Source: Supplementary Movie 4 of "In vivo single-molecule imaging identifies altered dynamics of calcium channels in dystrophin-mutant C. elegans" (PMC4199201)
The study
The authors use complementation-activated light microscopy (CALM) to image and track individual membrane proteins, including voltage-dependent calcium channels, in live adult C. elegans. The channel subunit UNC-36 is fused to a split-GFP that lacks one β-strand and is designed to stay dark until a synthetic peptide carrying the missing strand (M3), injected into the body cavity, binds it.

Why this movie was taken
It is a control for the labelling method. Two worms expressing UNC-36-split-GFP are shown side by side: left, microinjected with a high concentration of M3 peptide; right, not injected. Greyscale GFP-channel fluorescence, 488 nm excitation with an inclined light sheet (HILO). During the movie the operator moves the objective to focus at the muscle sarcolemma (the muscle cell membrane) and changes the laser angle to lower background, so focus and brightness change for technical reasons. Tissue autofluorescence can also contribute signal. Acquired at 80 ms per frame, played back at video rate; no printed clock. Scale bars 10 µm.

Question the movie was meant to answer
Does the GFP-channel signal at the body-wall muscles depend on injection of the M3 peptide?

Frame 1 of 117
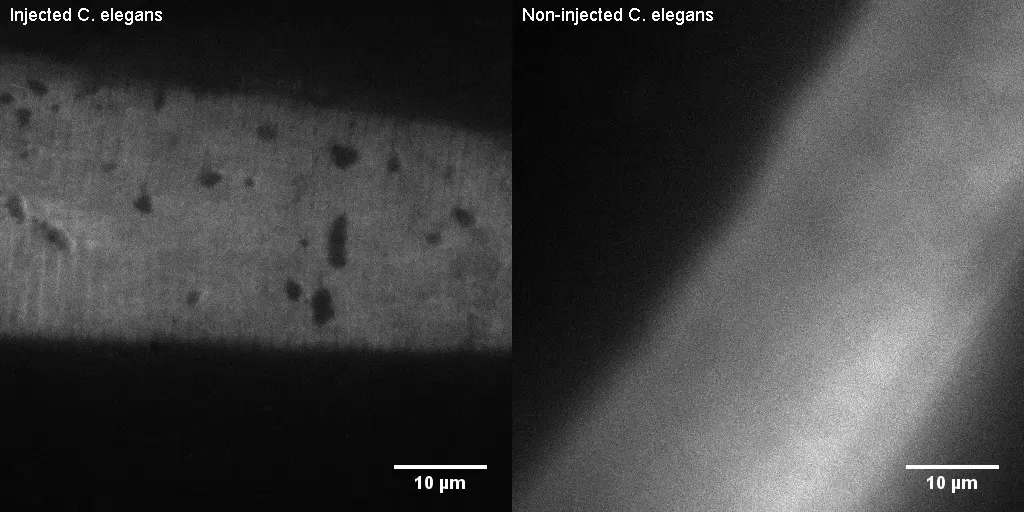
Body-wall muscle in C. elegans lies in four longitudinal quadrants beneath the cuticle and a thin hypodermis. When the sarcolemma depolarises, voltage-gated calcium channels open, and the calcium that enters drives contraction. UNC-36 is an α2δ-type subunit, known from other work to associate with pore-forming subunits and influence channel localisation and function. Here its split-GFP tag should stay dark until M3, delivered into the body cavity, reaches the membrane and supplies the missing strand. The test is whether signal patterned on the sarcolemma requires M3.

Neither worm yet shows identifiable channel signal. In the injected animal, fine bands about 1.7 µm apart cross the body. Striations in this muscle run nearly lengthwise, so these bands are more likely cuticle annuli, placing the focus near the body surface, above the muscle. The scattered dark patches are areas without fluorescence whose identity is unclear. The non-injected animal glows diffusely, brightest in a broad lengthwise band with no membrane or sarcomere pattern, as expected from out-of-focus autofluorescence, probably of the gut, whose granules are known to fluoresce. That glow looks brighter than the injected worm, but focus and laser angle have not been matched, so brightness alone cannot yet report M3-dependent labelling.

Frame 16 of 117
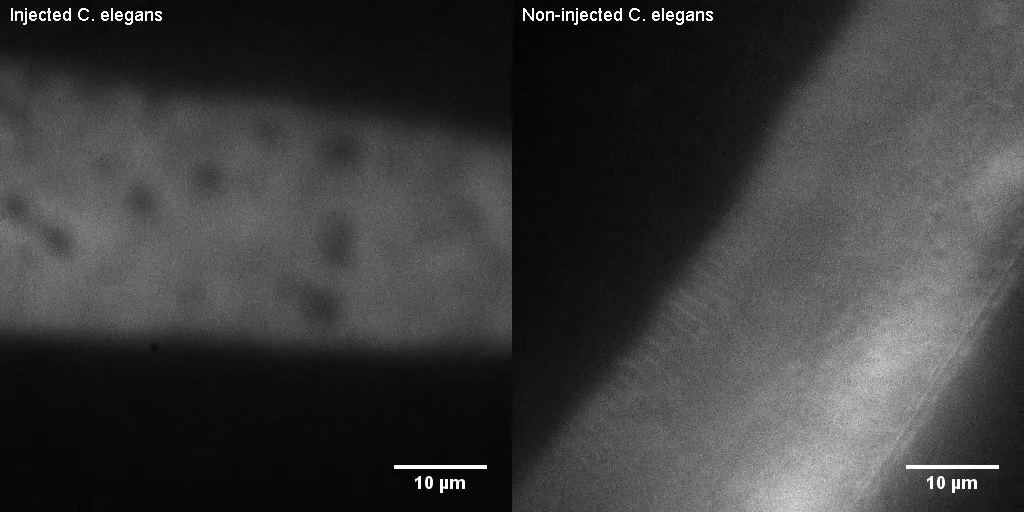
Neither worm has yet revealed channels on the sarcolemma, and what sharpens and fades here is probably cuticle passing through the focal plane. In the injected animal the annuli blur away together with the dark patches, so those patches probably lie at or near the body surface rather than in muscle. A diffuse glow remains, which cannot be divided between M3-completed UNC-36 and autofluorescence.

The non-injected animal now shows fine structure without any peptide. A lengthwise line sharpens near one flank, then resolves into closely spaced parallel lines, most likely the alae, the cuticle ridges over the lateral seam cells, although another lengthwise tissue boundary is possible. Short crosswise bands at the opposite margin then look like annuli. Crisp detail alone therefore does not report UNC-36; the control needs a muscle-membrane pattern that is absent without M3. The broad band stays hazy, still consistent with deeper gut autofluorescence.

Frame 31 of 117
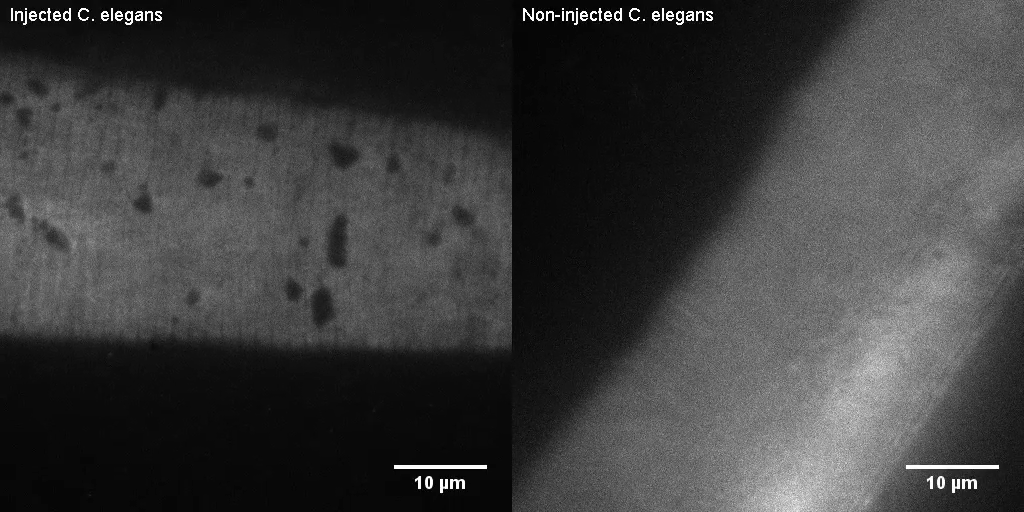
The injected worm's outer layers have returned to focus, still without a pattern that can be assigned to UNC-36 on muscle. The dark patches come back first, in the same places and with sharp outlines, and the annuli follow, crossing nearly the full body width. Muscle is confined to separate quadrants, so the extent and direction of these bands favour cuticle. The close succession of the two strengthens the idea that the patches lie at or near the surface. They may be gaps in a thin fluorescent layer or material masking it; nothing here shows whether that layer's fluorescence depends on M3.

In the non-injected worm, the annulus-like bands fade and the probable alae soften, while the broad glow persists, so that glow probably comes from other, deeper tissue such as gut. A faint dark spot near its edge might be an unlabelled vesicle. With the two worms focused at different depths, M3 dependence remains untested.

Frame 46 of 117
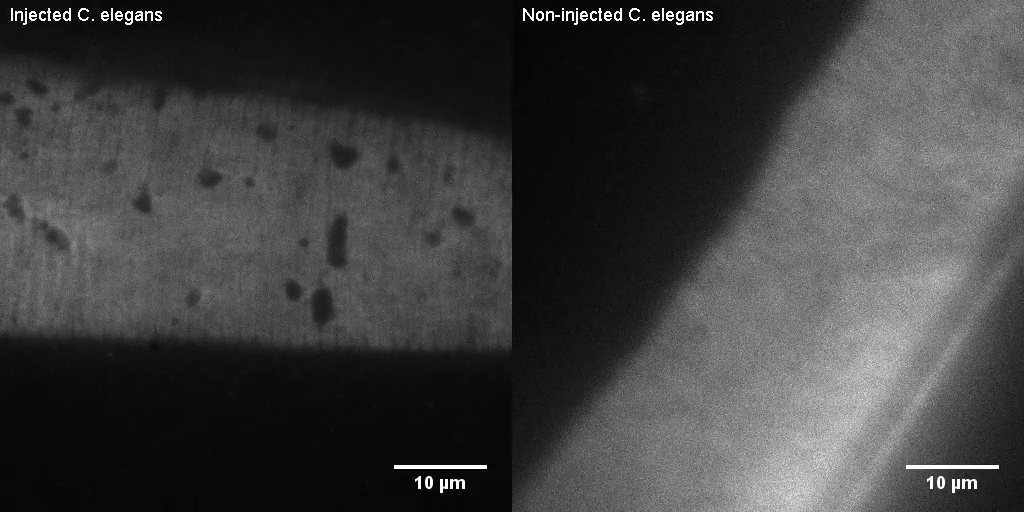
The non-injected worm shows another crisp structure without peptide, while neither animal yet presents UNC-36 on the muscle membrane. Along its flank, the fine parallel lines give way to a single sharp line, which then broadens and softens into a hazy stripe, with a darker strip between it and the gut-like glow. A change of this kind within about a second fits a shift of focus through alae, or cuticle seen edge-on, better than tissue remodelling. A muscle-quadrant border remains possible, but no sarcomere striations accompany it.

Faint mottling emerges across this worm's body, perhaps from hypodermis or underlying tissue. The dark spot at the glow's edge disappears, so it was probably confined to a shallow depth; its identity stays open.

The injected worm's annuli and dark patches stay sharp and fixed, indicating that its focus remains near the cuticle. Since its muscle has not been brought into view, the missing channel pattern does not yet count against M3 labelling.

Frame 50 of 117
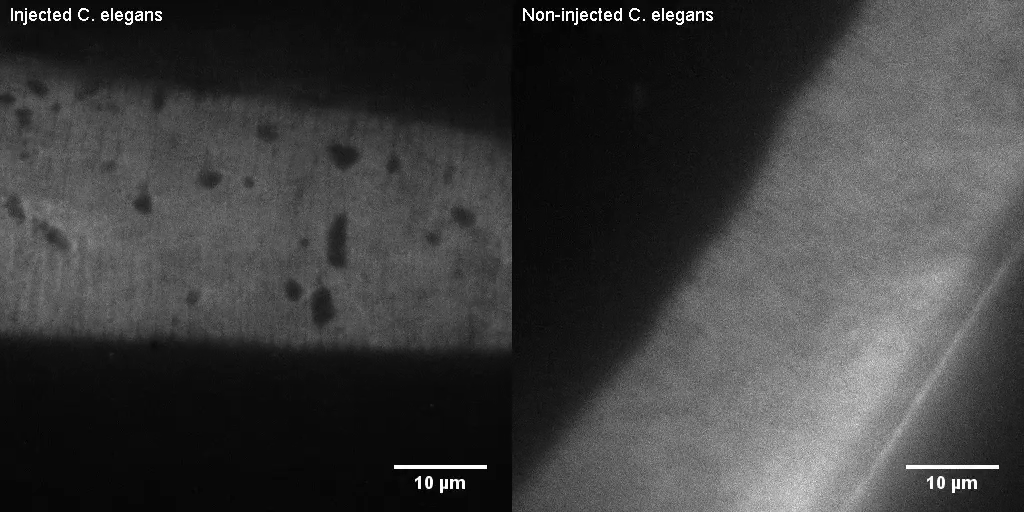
The flank structure of the non-injected worm comes back into focus, so its sharpness still reflects depth rather than any change in UNC-36. The hazy stripe narrows over four frames into one thin, continuous line in almost the same place, with the darker strip still separating it from the gut-like glow. This quick reversal supports a fixed structure crossed by the focal plane. Because fluorescence falls away just beyond the line, cuticle at the body margin, perhaps an alar ridge seen edge-on, is now somewhat likelier than a muscle-quadrant border. The line forms without M3, so it is probably autofluorescence, and the broad glow beside it stays diffuse.

In the injected worm, the annuli soften slightly while the dark patches keep their outlines. The patches may therefore lie at a slightly different depth from the annuli, though still near the surface. No sarcolemmal channel pattern has appeared in either animal, so M3 dependence remains untested.

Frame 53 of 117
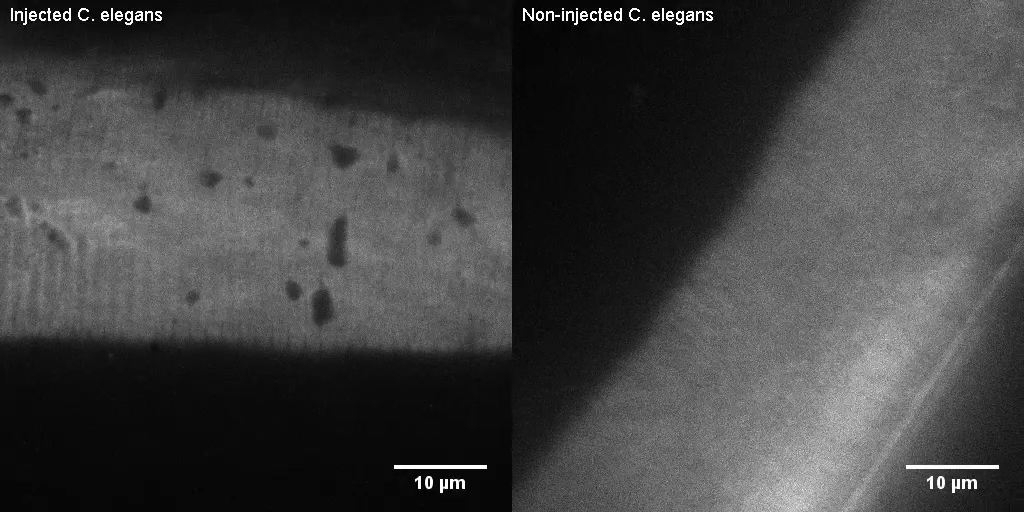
The injected worm's tissue just beneath the surface may be starting to come into view, though it does not yet show an identifiable UNC-36 pattern. Within about a quarter of a second, its body brightens and bolder crosswise bands emerge in one lengthwise zone, bordered by short bright streaks. The bands run at right angles to what muscle striations would show. They may be annular furrows, or perhaps the hypodermal attachments known to line up with the annuli over muscle. Elsewhere the annuli stay soft and a few fainter dark patches fade, while the large ones remain sharp, so focus has shifted only slightly. New M3 binding is an unlikely cause of the brightening, since the change in focus or laser angle could produce it.

In the non-injected worm, the broad glow dims slightly and the flank line separates into two fine lines. Paired ridges favour alae over a muscle border. M3 dependence is still untested.

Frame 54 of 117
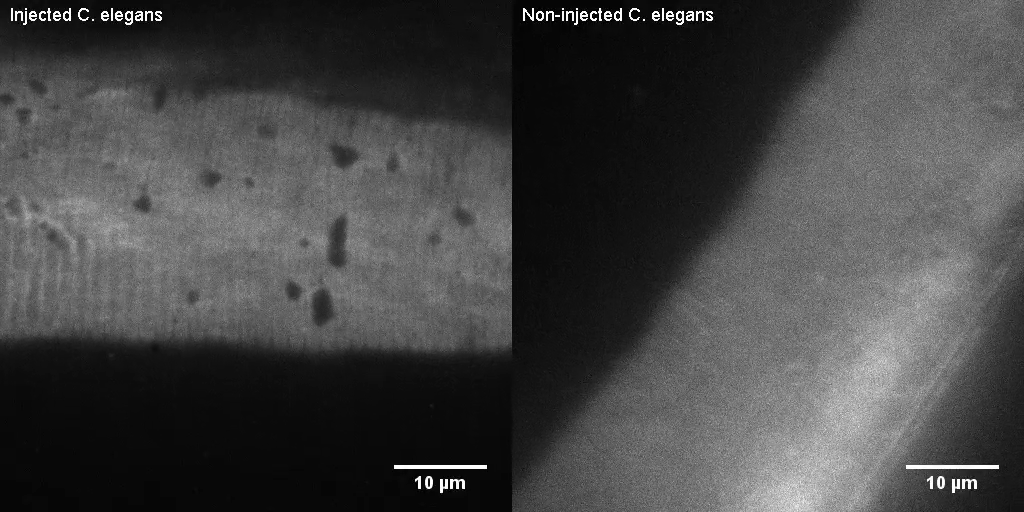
The injected worm's tissue is still being viewed close to its surface, and UNC-36 shows no muscle-membrane pattern there. Within a single frame, the bold crosswise bands at one end gain a little contrast, and the bright streaks bordering them join into a short, wavy line. This fits cuticle furrows or the underlying hypodermis meeting the focal plane at a slight tilt, with the zone's border perhaps marking the edge of a muscle quadrant or of the lateral seam. The large dark patches keep their outlines, and no lengthwise striations appear, so nothing yet points to M3-completed channels on the sarcolemma.

In the non-injected worm, the paired flank lines become fainter and more widely spread, while the glow beside them turns uneven and partly fills the darker strip. Focus is probably leaving the alae for the tissue beneath. That uneven glow arises without peptide, so similar haze in the injected worm could not by itself be credited to UNC-36.

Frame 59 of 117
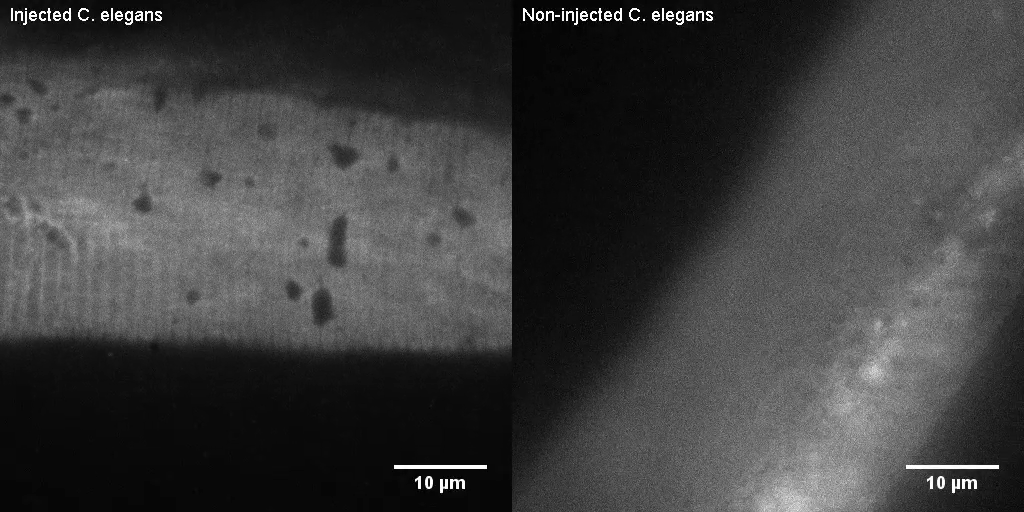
The non-injected worm's autofluorescent tissue comes into focus, showing that bright, structured signal can arise without M3. Over about 0.4 s the probable alae vanish first. The broad glow then breaks up into bright granules and clumps with small, round dark spots along its inner edge, while the rest of the body dims to a featureless haze. The granules fit the lysosome-related organelles known to fluoresce in gut cells, and the dark spots could be lipid droplets or other vesicles. This supports the earlier gut interpretation, although granular hypodermis near the alae remains possible. The dimming elsewhere may reflect the changed laser angle. No lengthwise striations appear as focus moves inward, but this brief pass need not have held the sarcolemma in focus.

The injected worm barely changes: its annuli become slightly clearer and the dark patches stay fixed, so it is still being viewed near the cuticle. UNC-36 labelling on muscle therefore remains untested.

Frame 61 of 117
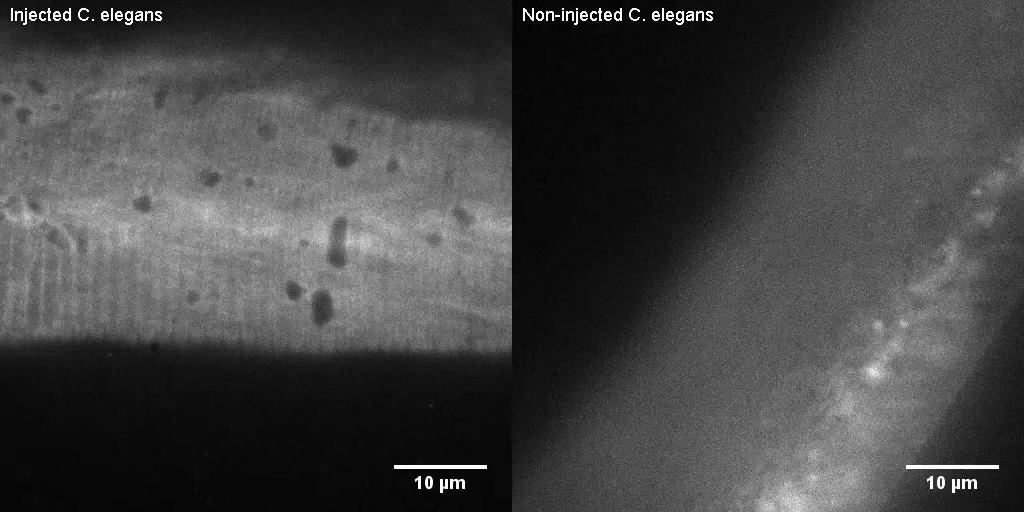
The injected worm begins to show tissue beneath its surface, the first lengthwise structure that could belong to muscle. Over two frames (about 0.16 s), an uneven bright band emerges along the mid-body with faint lengthwise streaks, and another streak appears near one margin. The elongated dark patch partly fills in where the band passes it, as if deeper light were showing around a shallow, blurring mask, which supports placing the patches above this layer. The band might be muscle carrying M3-completed UNC-36, but it has no resolved striations or sarcolemmal outline. It also borders the zone of bold crosswise bands; if those are hypodermal attachments over muscle, the band could instead be lateral hypodermis. Its rapid appearance fits refocusing or a changed laser angle, not new peptide binding.

In the non-injected worm, the granules sharpen into discrete points in the same places, still without a membrane pattern. Since that autofluorescence needs no peptide, the injected worm's band cannot yet be credited to M3.

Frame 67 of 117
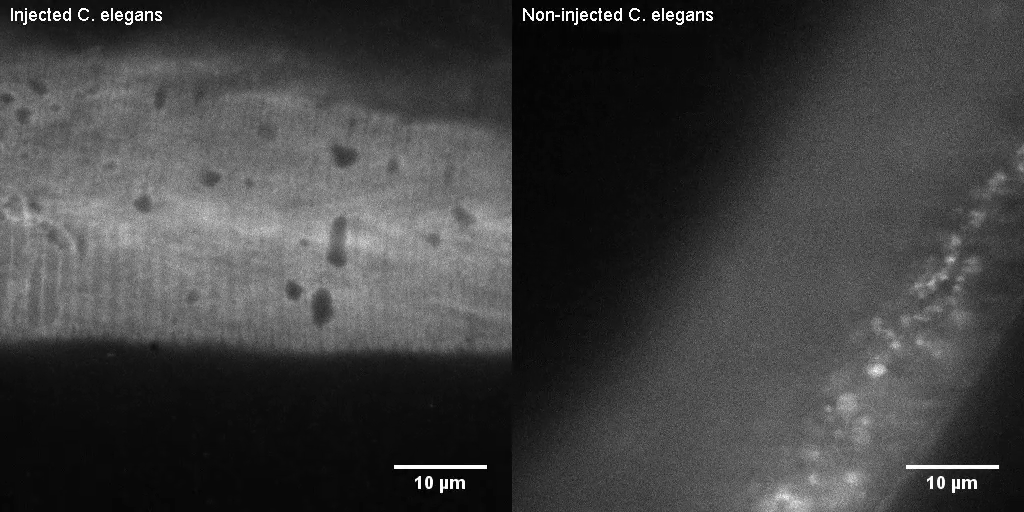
The non-injected worm's granular tissue now lies well within focus, and its organelles show their own fluorescence without M3. Over the first three or four frames the clumps resolve into separate points up to about 1 µm across, some strung in short rows, with larger, softer discs near 2 µm among them; little changes afterwards. The brightest granules hold their positions, so focus, rather than organelle movement or formation, explains their appearance. Their size and brightness strengthen the case for autofluorescent gut granules, although their place near one flank leaves hypodermal vesicles possible. The rest of the body stays featureless, with no striated or membrane-outlined muscle.

The injected worm scarcely changes: its lengthwise band, streaks, annuli and dark patches keep their places and nearly the same contrast for about half a second. The band is therefore a steady feature of this view rather than a passing flicker, but without resolved striations it gains no support as UNC-36 on muscle. Comparable sarcolemma has still not been seen in both animals, and M3 dependence remains untested.

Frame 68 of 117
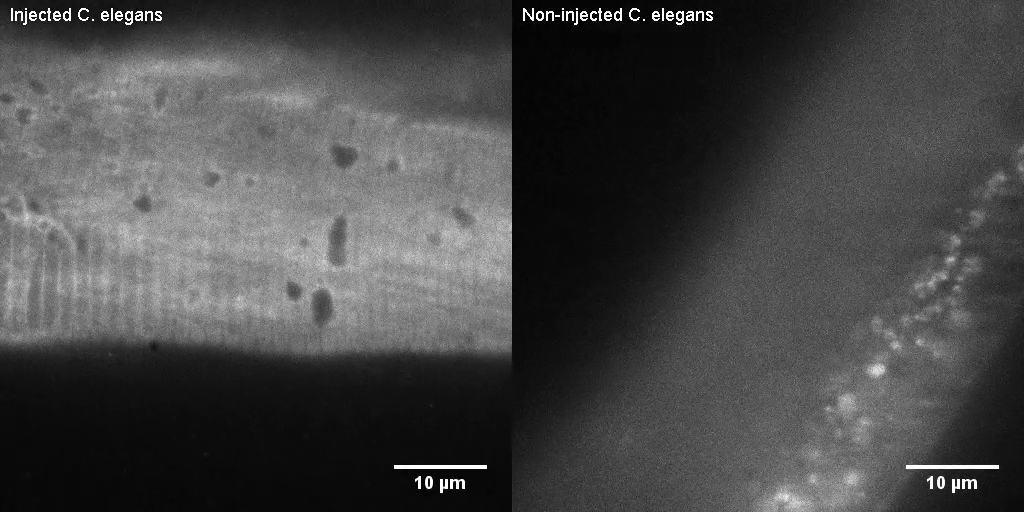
The injected worm's tissue just beneath the cuticle is suddenly lit differently, bringing up faint lengthwise texture that could be the first hint of muscle. Within one frame (80 ms) the whole body brightens by about 14% while the dark patches keep their outlines, so a step in laser angle explains the change better than refocusing, and far better than new M3 binding or channel movement. The bold crosswise bands gain slightly inside a curved bright border, streaks stand out along the opposite margin, and fine lengthwise streaks appear beside the softer annuli. The bands' confinement to a bordered zone fits hypodermal attachments over muscle somewhat better than plain cuticle furrows, though both remain possible. The streaks run the right way for muscle striations, but are too faint and irregular to assign to M3-completed UNC-36.

The mid-body band spreads toward the near margin, and the elongated patch darkens again where the band had crossed it. The patch stays in place while the glow redistributes, supporting separate layers.

The non-injected worm's granules do not visibly change, and no comparable sarcolemma is in view, so M3 dependence is unresolved.

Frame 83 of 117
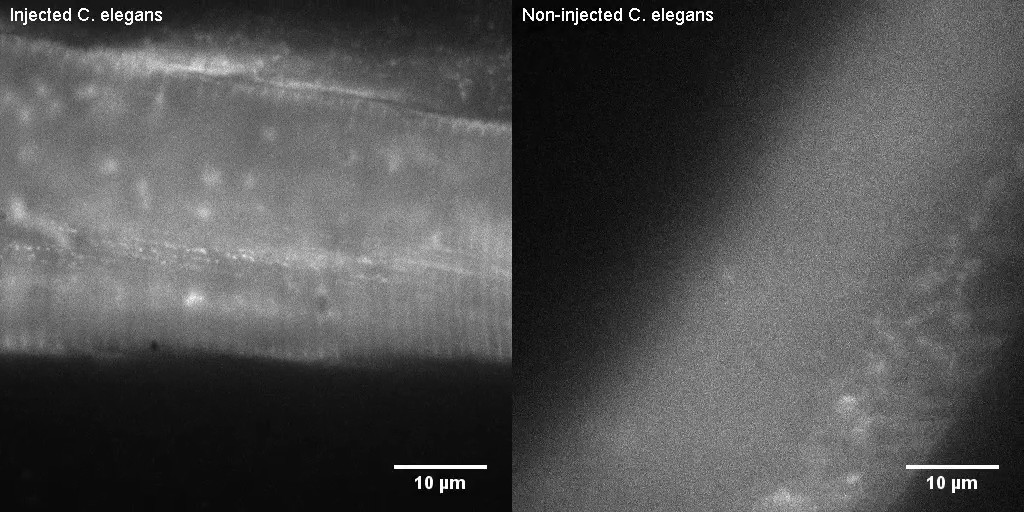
The injected worm's cuticle passes through focus, and just beyond it UNC-36 completed by M3 may be making its first appearance, as rows of dots. Lengthwise streaks persist briefly, then crosswise bands 1.5–1.8 µm apart sharpen over almost the whole body near frame 77 and fade. That breadth exceeds a muscle quadrant, so I now favour cuticle annuli over the hypodermal attachments suggested at frame 68. The smaller dark patches turn bright in place while the largest merely fade into the surrounding glow, which argues against simple masks and fits small surface relief or refractile bodies crossed by the focal plane.

As the annuli fade, a few close rows of dots line up lengthwise, slightly oblique to the body margins. They sharpen after the annuli, so they probably lie deeper, where muscle should be. They are still soft and few, and alae interrupted by annuli, or a muscle or seam-cell border, remain possible.

The non-injected worm's granules blur and fade where they lie, as if focus moves past them. Its body haze brightens abruptly near frame 78, but image noise climbs more steeply, so altered display scaling or illumination, not added fluorescence, is the likely cause. That haze needs no M3 and shows no striations, so M3 dependence at muscle remains untested.

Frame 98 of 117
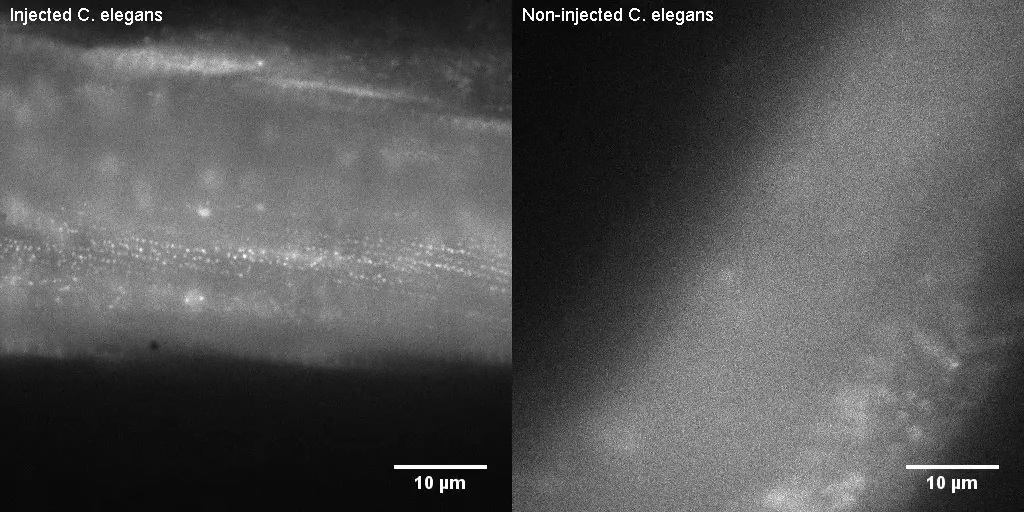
The injected worm now shows its first convincing candidate for labelled muscle membrane: UNC-36 completed by M3, probably clustered at or near dense bodies, the finger-like structures linking the contractile lattice to the sarcolemma. In about 0.5 s the faint dots double in contrast and resolve into several rows, then hold their places, softening slightly. Neighbouring dots lie about 0.8 µm apart and the closest rows about 0.9 µm, running a few degrees oblique to the body margins. Dense-body rows are reported about 6° from the filament axis in relaxed muscle, though with somewhat wider gaps of 1.0–1.5 µm (PMC12703992). The pore-forming channel EGL-19 is found near dense bodies (PMC2788698), which would put calcium entry beside the contractile filaments. Other movies of this study show similar dot arrays for labelled UNC-36. The dots sharpen as the annuli fade, and their rows outnumber the three adult alae (PMC13395344), so alae look unlikely, though not excluded. Sudden appearance reflects refocusing, not fresh binding.

In the non-injected worm, some granules blur while others and a short streak near the flank sharpen, but no dotted rows form. This contrast favours M3 dependence, provisionally, because its sarcolemma has not been clearly identified in focus.

